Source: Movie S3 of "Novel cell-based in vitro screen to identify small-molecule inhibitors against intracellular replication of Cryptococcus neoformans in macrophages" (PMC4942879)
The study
The authors screen a library of approved drugs on mouse J774A.1 macrophages infected with the fungus Cryptococcus neoformans, and test how selected compounds affect the fungus and the phagosome that holds it.

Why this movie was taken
It belongs to a set comparing untreated, DMSO (solvent) and D9-treated macrophages. Here the cells are in 5 µM D9 (fendiline hydrochloride, a calcium-channel blocker). The caption's heading says DMSO but its description says D9; D9 is the likely reading. Macrophages were activated with PMA and given serum-opsonised yeast of strain H99-GFP; drug and dye were added 2 h after infection. Single panel, merged: brightfield (grey), GFP from the fungus (green), LysoTracker Red (red), a dye that accumulates in acidic compartments. The methods give one image every 5 min; the caption says the movie runs until 4.5 h post infection. No clock is printed. Scale bar 5 µm.

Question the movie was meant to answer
Does the LysoTracker signal at the phagosome containing the fungus change over time in a D9-treated macrophage, and if so, when and how?

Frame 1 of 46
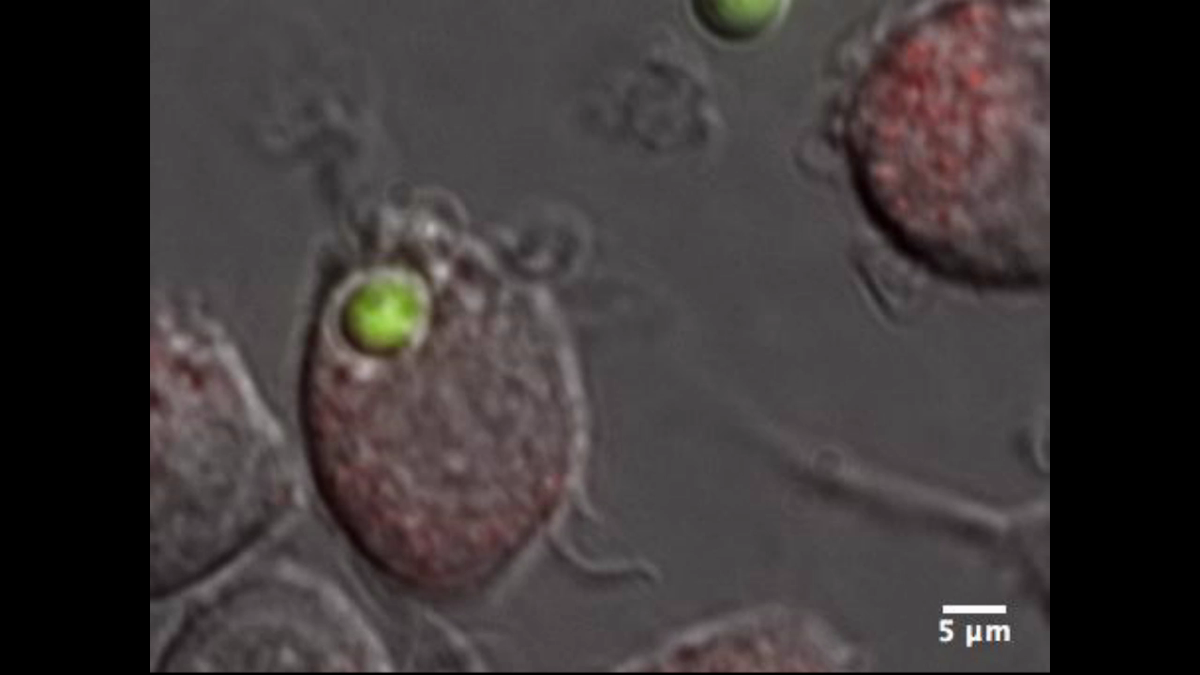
A macrophage has engulfed a single *Cryptococcus neoformans* yeast and holds it near its ruffled, blebbing edge. The fungus expresses GFP strongly and is round and unbudded, about 5 to 6 µm across, or about 8 µm including the clear rim around it. That rim is probably capsule plus the space inside the phagosome, though brightfield cannot separate them.

Normally, serum opsonins on the yeast engage macrophage receptors, actin-driven membrane closes around it, and the new phagosome matures by fusing with endosomes and lysosomes. The V-ATPase pumps in protons, and hydrolases become active. *Cryptococcus* is unusual in that it tolerates acid and can replicate in this compartment; in other work its phagosomes either acidify and stay acidic, acidify and then neutralise, or never acidify [PMC9538179]. LysoTracker accumulates where pH is low, so a ring of dye around the yeast would report an acidified phagosome. The test is whether that signal changes under fendiline, which could act through calcium-dependent fusion or, being a cationic amphiphilic amine, on lysosomes directly.

At this start, LysoTracker marks small acidic vesicles scattered through the cytoplasm, densest at the pole away from the yeast, but forms no clear ring at the phagosome. The phagosome may not be acidic, or the recently added dye may still be loading. A neighbouring macrophage with no visible yeast already labels more strongly, and another yeast lies outside the cells.

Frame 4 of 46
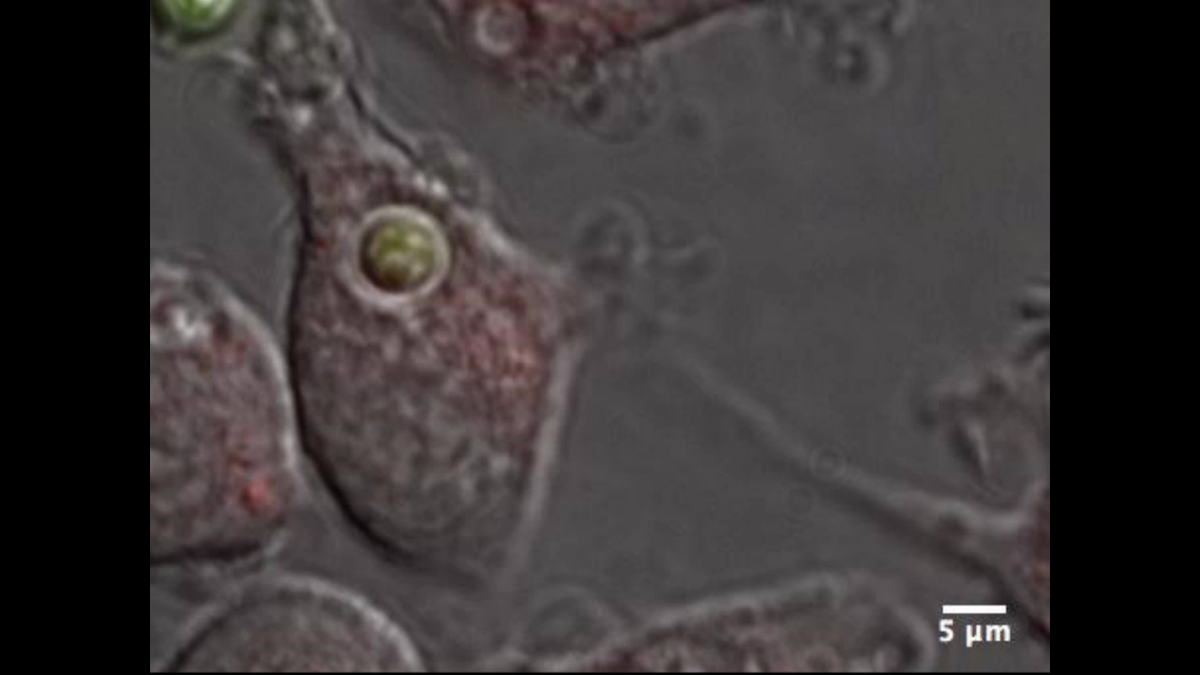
The macrophage is polarising: over about 15 minutes its ruffled end has grown from a small knob into a broad protrusion reaching close to a yeast outside the cell, probably by actin-driven extension. Whether it is touching that yeast or sensing it is unclear. Its acidic vesicles have redistributed too, leaving the far pole and gathering along the flank beside the phagosome, probably by transport along microtubules. They are now closer to the phagosome, but LysoTracker still forms no distinct ring, so neither fusion nor acidification is established.

The engulfed yeast has changed abruptly. Its GFP slipped by about a fifth over the first 10 minutes, then fell to under a third of its starting level in the last 5. What remains is weak GFP with LysoTracker signal only slightly above that of the surrounding cytoplasm, so the GFP loss comes before any strong dye gain. GFP is quenched by acid, so the fungal cytoplasm may be acidifying, perhaps after membrane damage, or GFP may be leaking out. A focus shift as the macrophage reshaped could also contribute; the yeast remains round and intact, so death cannot be concluded.

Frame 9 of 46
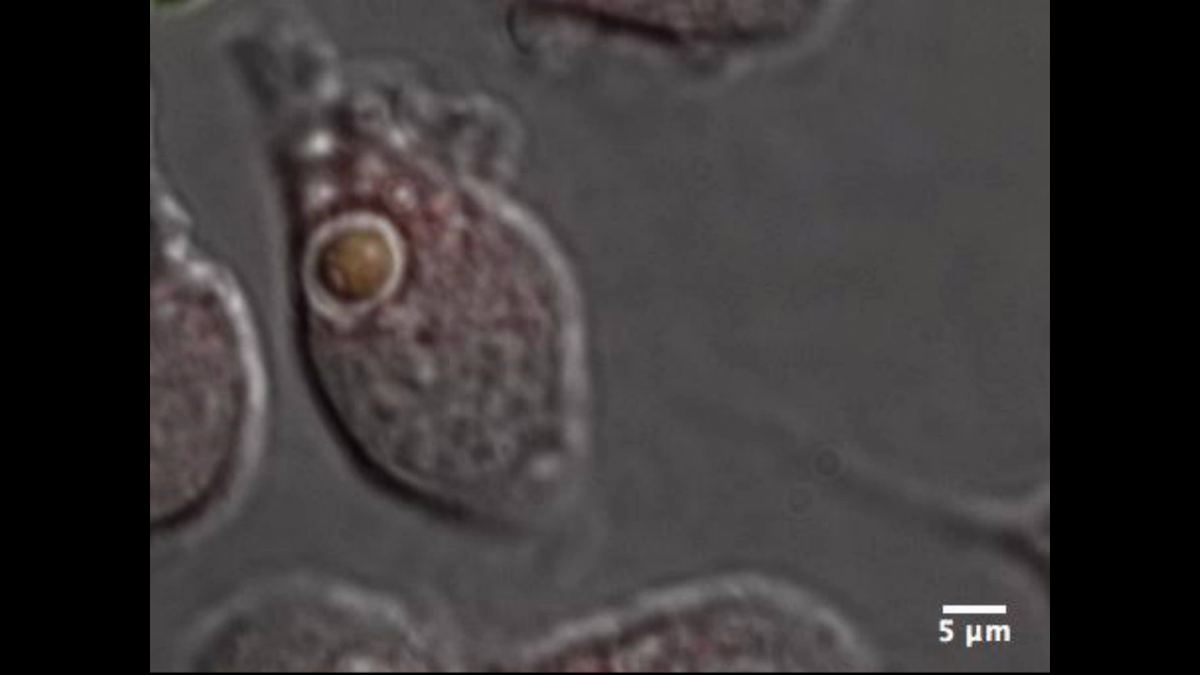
The engulfed yeast now gains LysoTracker. The dye signal over its body roughly doubles within 25 minutes and rises above that of the surrounding cytoplasm, while the remaining GFP, after slipping a little further in the first 10 minutes, holds at a low level. The yeast thus goes from mixed to dye-dominated mainly because dye builds up. The steady, one-way gain makes a focus change a weaker explanation than it seemed earlier, and a yeast outside the cell still shows strong GFP, which argues against general bleaching. Most likely the phagosome has acidified and the fungus can no longer keep its cytoplasm near neutral, so GFP is quenched or lost first and dye enters afterwards. Non-specific dye binding to a damaged yeast would look similar. The yeast has not budded, swollen or collapsed, so its viability remains open.

The dye fills the yeast body rather than forming a distinct ring in the phagosome. The macrophage's acidic vesicles have shifted from the flank toward the phagosome and ruffled pole, perhaps supplying lysosomal content, though no fusion is resolved. The protrusion toward the outside yeast withdrew, then re-extended, suggesting exploratory ruffling rather than capture.

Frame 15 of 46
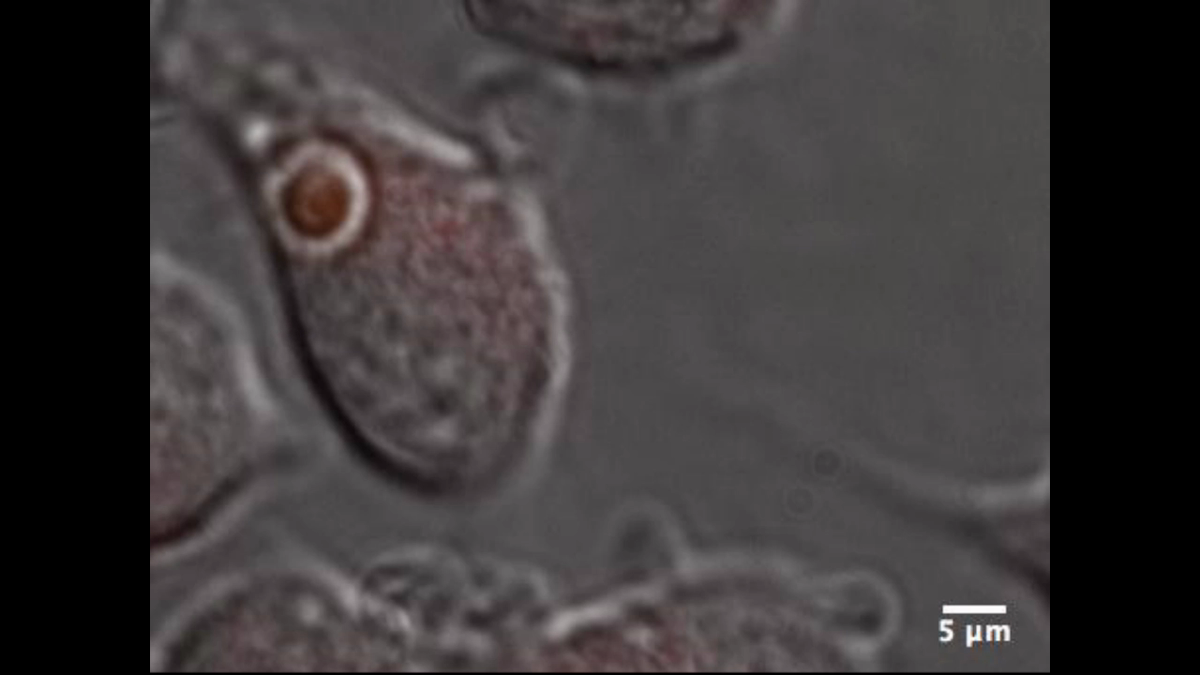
The engulfed yeast finishes most of its shift to LysoTracker. Over the first 15 minutes its dye signal rises by about another quarter and then holds, while GFP stays level until then and falls by about a third over the last 15. Dye uptake and loss of the remaining GFP are therefore partly separate steps. This fits a fungus that no longer holds its pH against an acidic phagosome, first filling with dye and then losing the rest of its GFP by quenching, leakage or breakdown. Dye binding to damaged fungal material remains possible. From about halfway through, a faint halo of dye-tinted signal also appears just outside the pale rim, the first hint of label at the phagosome's edge, but glow from the yeast body could produce it. The yeast stays round and unbudded, so it shows no sign of replicating.

The macrophage's acidic vesicles spread from the ruffled pole to the flank opposite the phagosome, yet the yeast's dye signal does not fall clearly. Their crowding beside the phagosome is therefore not needed to maintain it. These vesicles still label, so fendiline has not abolished lysosomal acidity. The macrophage keeps ruffling and finally stretches its yeast-bearing end forward, carrying the phagosome with it, so it remains motile.

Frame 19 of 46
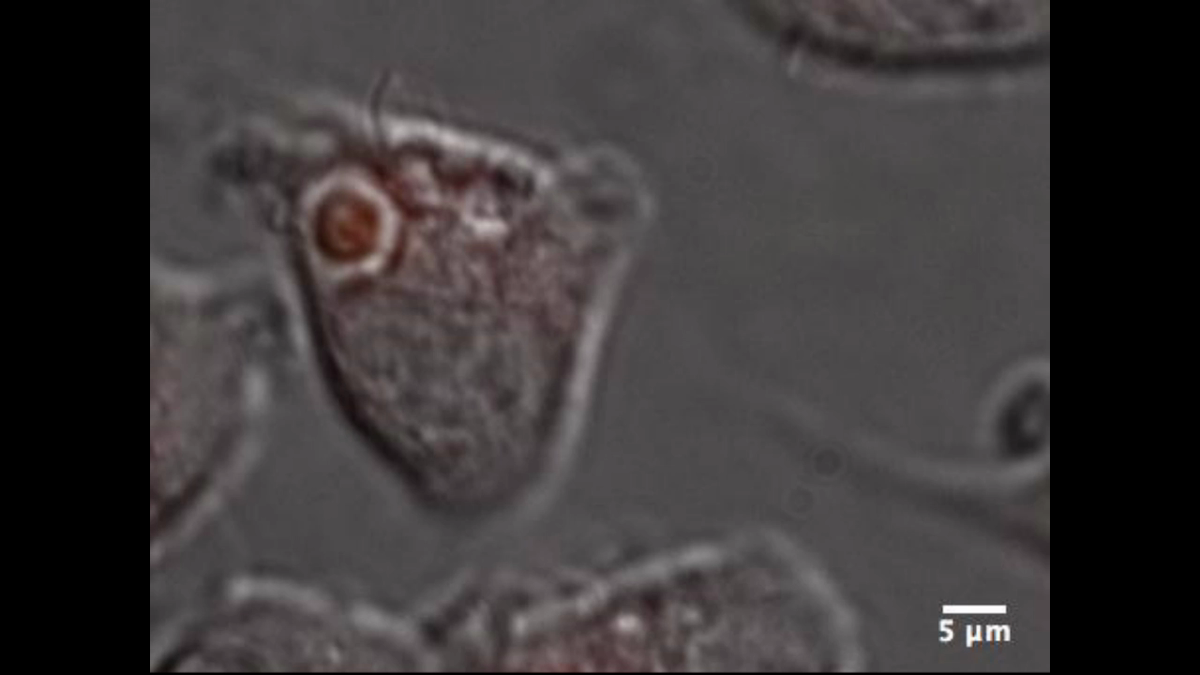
The macrophage is gathering acidic compartments around the phagosome's inward side while new vacuoles form at the ruffled pole. Over these 20 minutes, refractile vesicles go from one or two beside the yeast to a cluster, including one larger vacuole after 15 minutes that then looks flattened or broken up. They are probably macropinosomes taken in by the ruffling edge. Fendiline-swollen endolysosomes or lipid droplets are alternatives, and a neighbouring macrophage with no visible yeast has similar bodies, so infection may not be the cause.

LysoTracker concentrates between these vesicles and becomes a patchy crescent outside the phagosome's pale rim. Glow from the yeast should be more even, so this one-sided label strengthens the case for lysosomes docked at the phagosome. Fusion is still not resolved, and no complete ring has formed.

The yeast body stays dye-dominated with little further change, round and unbudded, suggesting its GFP-to-dye shift is near a plateau. The macrophage draws back its narrow extension and broadens its front.

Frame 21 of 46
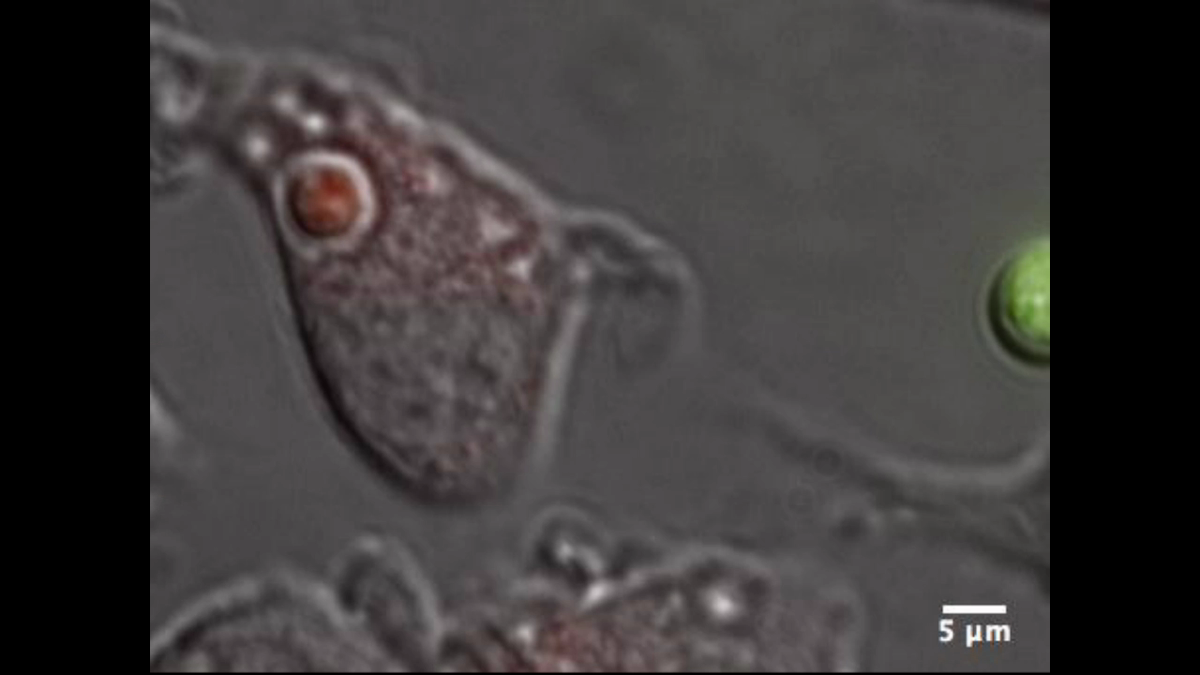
The macrophage disperses the acidic vesicles that had crowded around the phagosome, so the earlier crescent now looks like transient clustering rather than stable docking. LysoTracker outside the pale rim shrinks to inward-side patches after 5 minutes and is faint by 10, while fine labelled vesicles spread through the front half of the cell, leaving the rear region, probably the nucleus, largely clear. Fusion could also consume vesicles, but no ring forms; a slight focus change may contribute to the loss.

The yeast body remains dye-dominated, round and unbudded, so its label does not depend on that crescent. It looks about a quarter brighter in the last 5 minutes, but brightens in brightfield too, so focus is likelier than new dye. A strongly GFP-positive yeast appears outside the cell. It shows that GFP can still be recorded, although a yeast that has just drifted in may have had less light exposure than the engulfed one.

The macrophage stretches its yeast-bearing end while the opposite corner first rounds out, then throws out a thin ruffle, probably by actin assembly. Refractile vesicles lie at both active ends, which fits macropinocytosis, though uptake itself is not resolved.

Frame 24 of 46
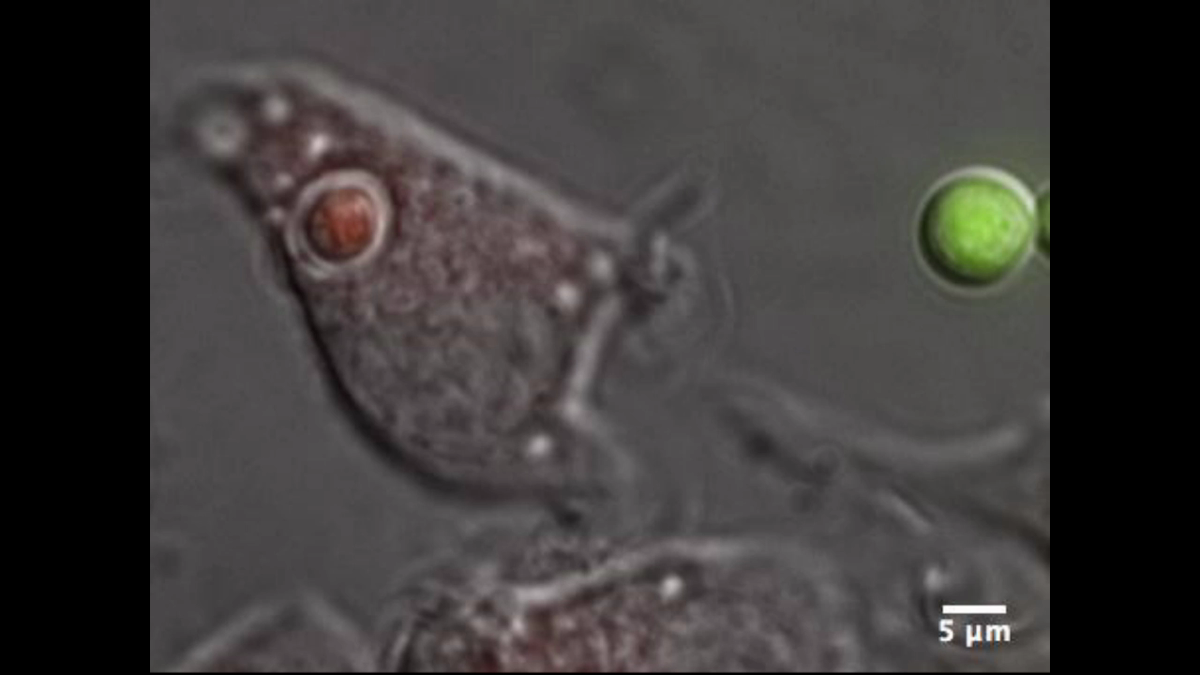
The macrophage keeps remodelling its edge while the phagosome holds its state. The small refractile vesicles appear where the membrane has been active: one sits under the corner ruffle as that ruffle narrows and withdraws, and after a new fold forms at the rear end, another lies just inside it by the last frame. This timing strengthens the case for macropinosomes over fendiline-swollen lysosomes or lipid droplets, although no cup is seen to close. They carry no obvious LysoTracker, as expected if they are new and not yet acidified.

The engulfed yeast remains dye-dominated, round and unbudded, supporting a plateau. LysoTracker stays fine and diffuse through the front half of the cell, with no crescent or ring re-forming, so there is still no sign that lysosomes are docking stably.

The outside yeast, now fully in view, is larger and strongly GFP-positive, and touches a second GFP-positive body. That could be a bud or simply an adhering neighbour, so growth outside cells is possible but unproven.

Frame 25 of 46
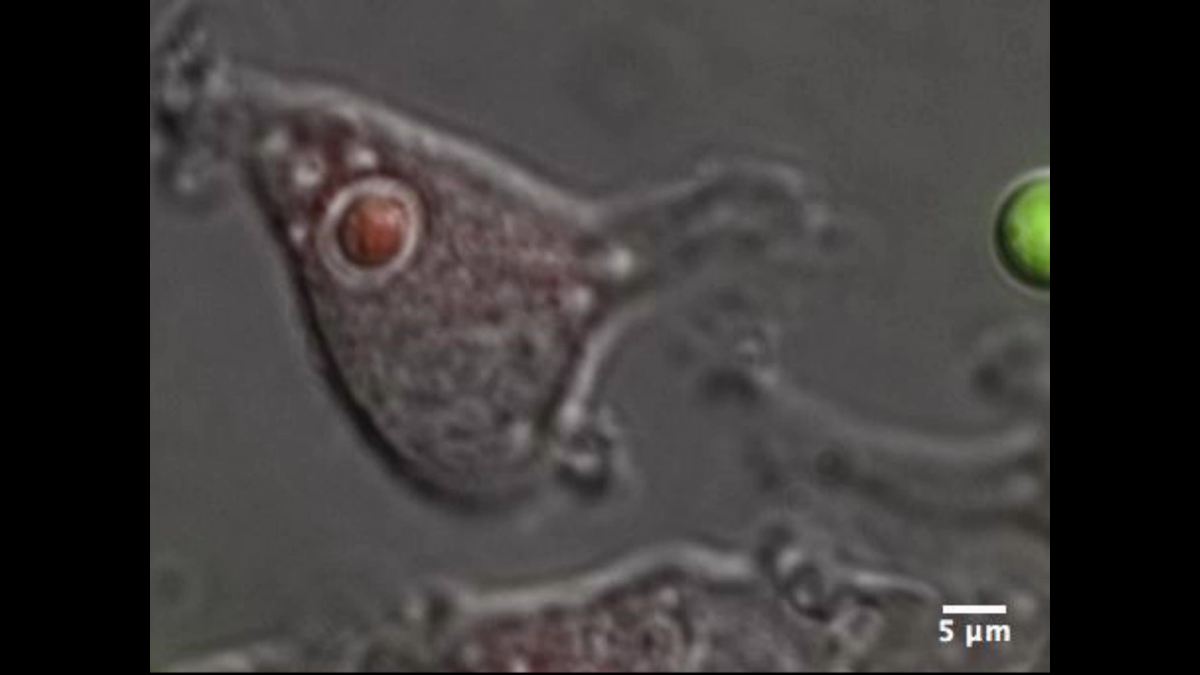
The macrophage pushes out membrane at several points at once, so it is still not committed to one direction. In five minutes the thin corner ruffle becomes a broad, folded sheet reaching well over 10 µm toward the outside yeast, while the yeast-bearing end forms a dense ruffle and the rear fold rounds into a compact knob. Such fast growth probably reflects bursts of Arp2/3-driven actin assembly, which fendiline has evidently not blocked. The outside yeast moves about 6 µm away before any contact is visible, so it is not held; drift is likely.

The phagosome shifts roughly 2 µm inward along with nearby vesicles, suggesting that the cytoplasm carries it as the cell stretches. Refractile vesicles now cluster on its ruffle-facing side with somewhat denser LysoTracker patches between them. This may be renewed lysosome crowding, but one frame cannot show docking, and no ring forms. The engulfed yeast stays dye-dominated, round and unbudded, so the plateau holds.

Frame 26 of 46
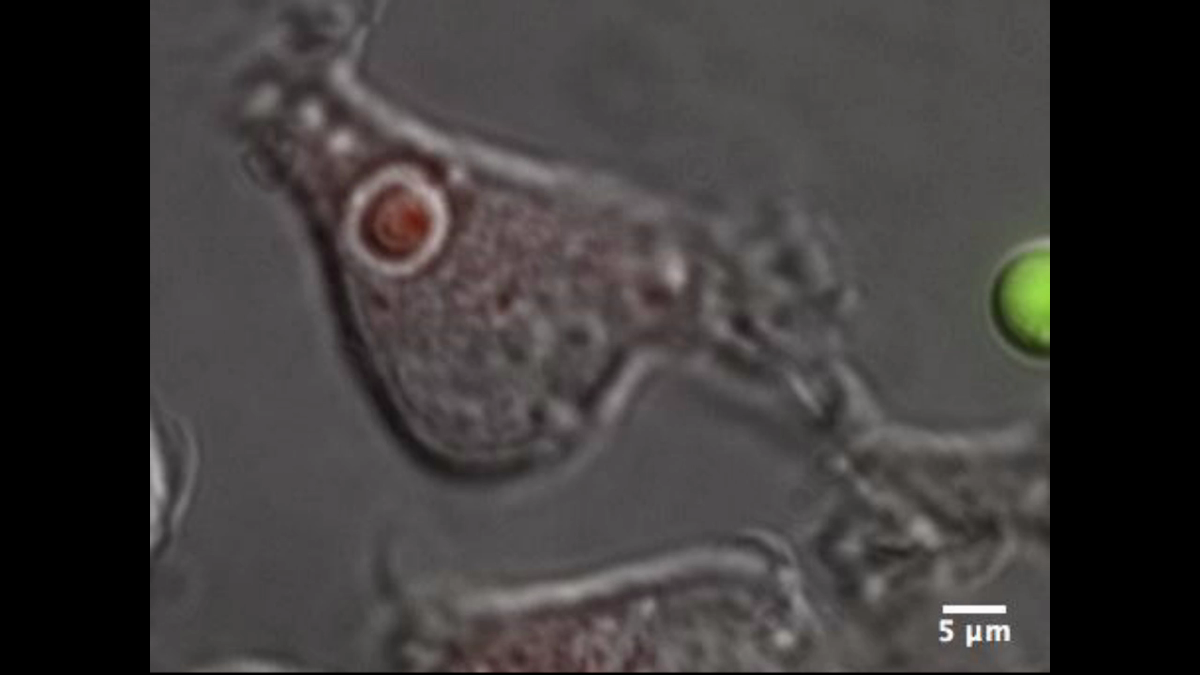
The macrophage now concentrates its spreading on one front. Within five minutes the folded corner sheet fills out into a thick, ruffled protrusion, with labelled cytoplasm entering its base. The rear knob is absorbed and the yeast-bearing end narrows to a neck. Actin assembly at the front and actomyosin contraction elsewhere would probably produce this pattern. The protrusion bends away from the outside yeast and appears to meet a neighbouring macrophage's ruffled process, though overlap would look the same.

The phagosome moves another 2 µm or so into the cell body, while the refractile vesicles stay behind in the neck. They are therefore not firmly attached to it, and the denser LysoTracker patches between them have thinned, so the possible renewed crowding did not last. A few discrete labelled bodies appear deeper in the cytoplasm, but no ring forms. The engulfed yeast remains dye-dominated and unbudded. Its rim is brighter but no wider overall, which fits a focus change better than phagosome swelling.

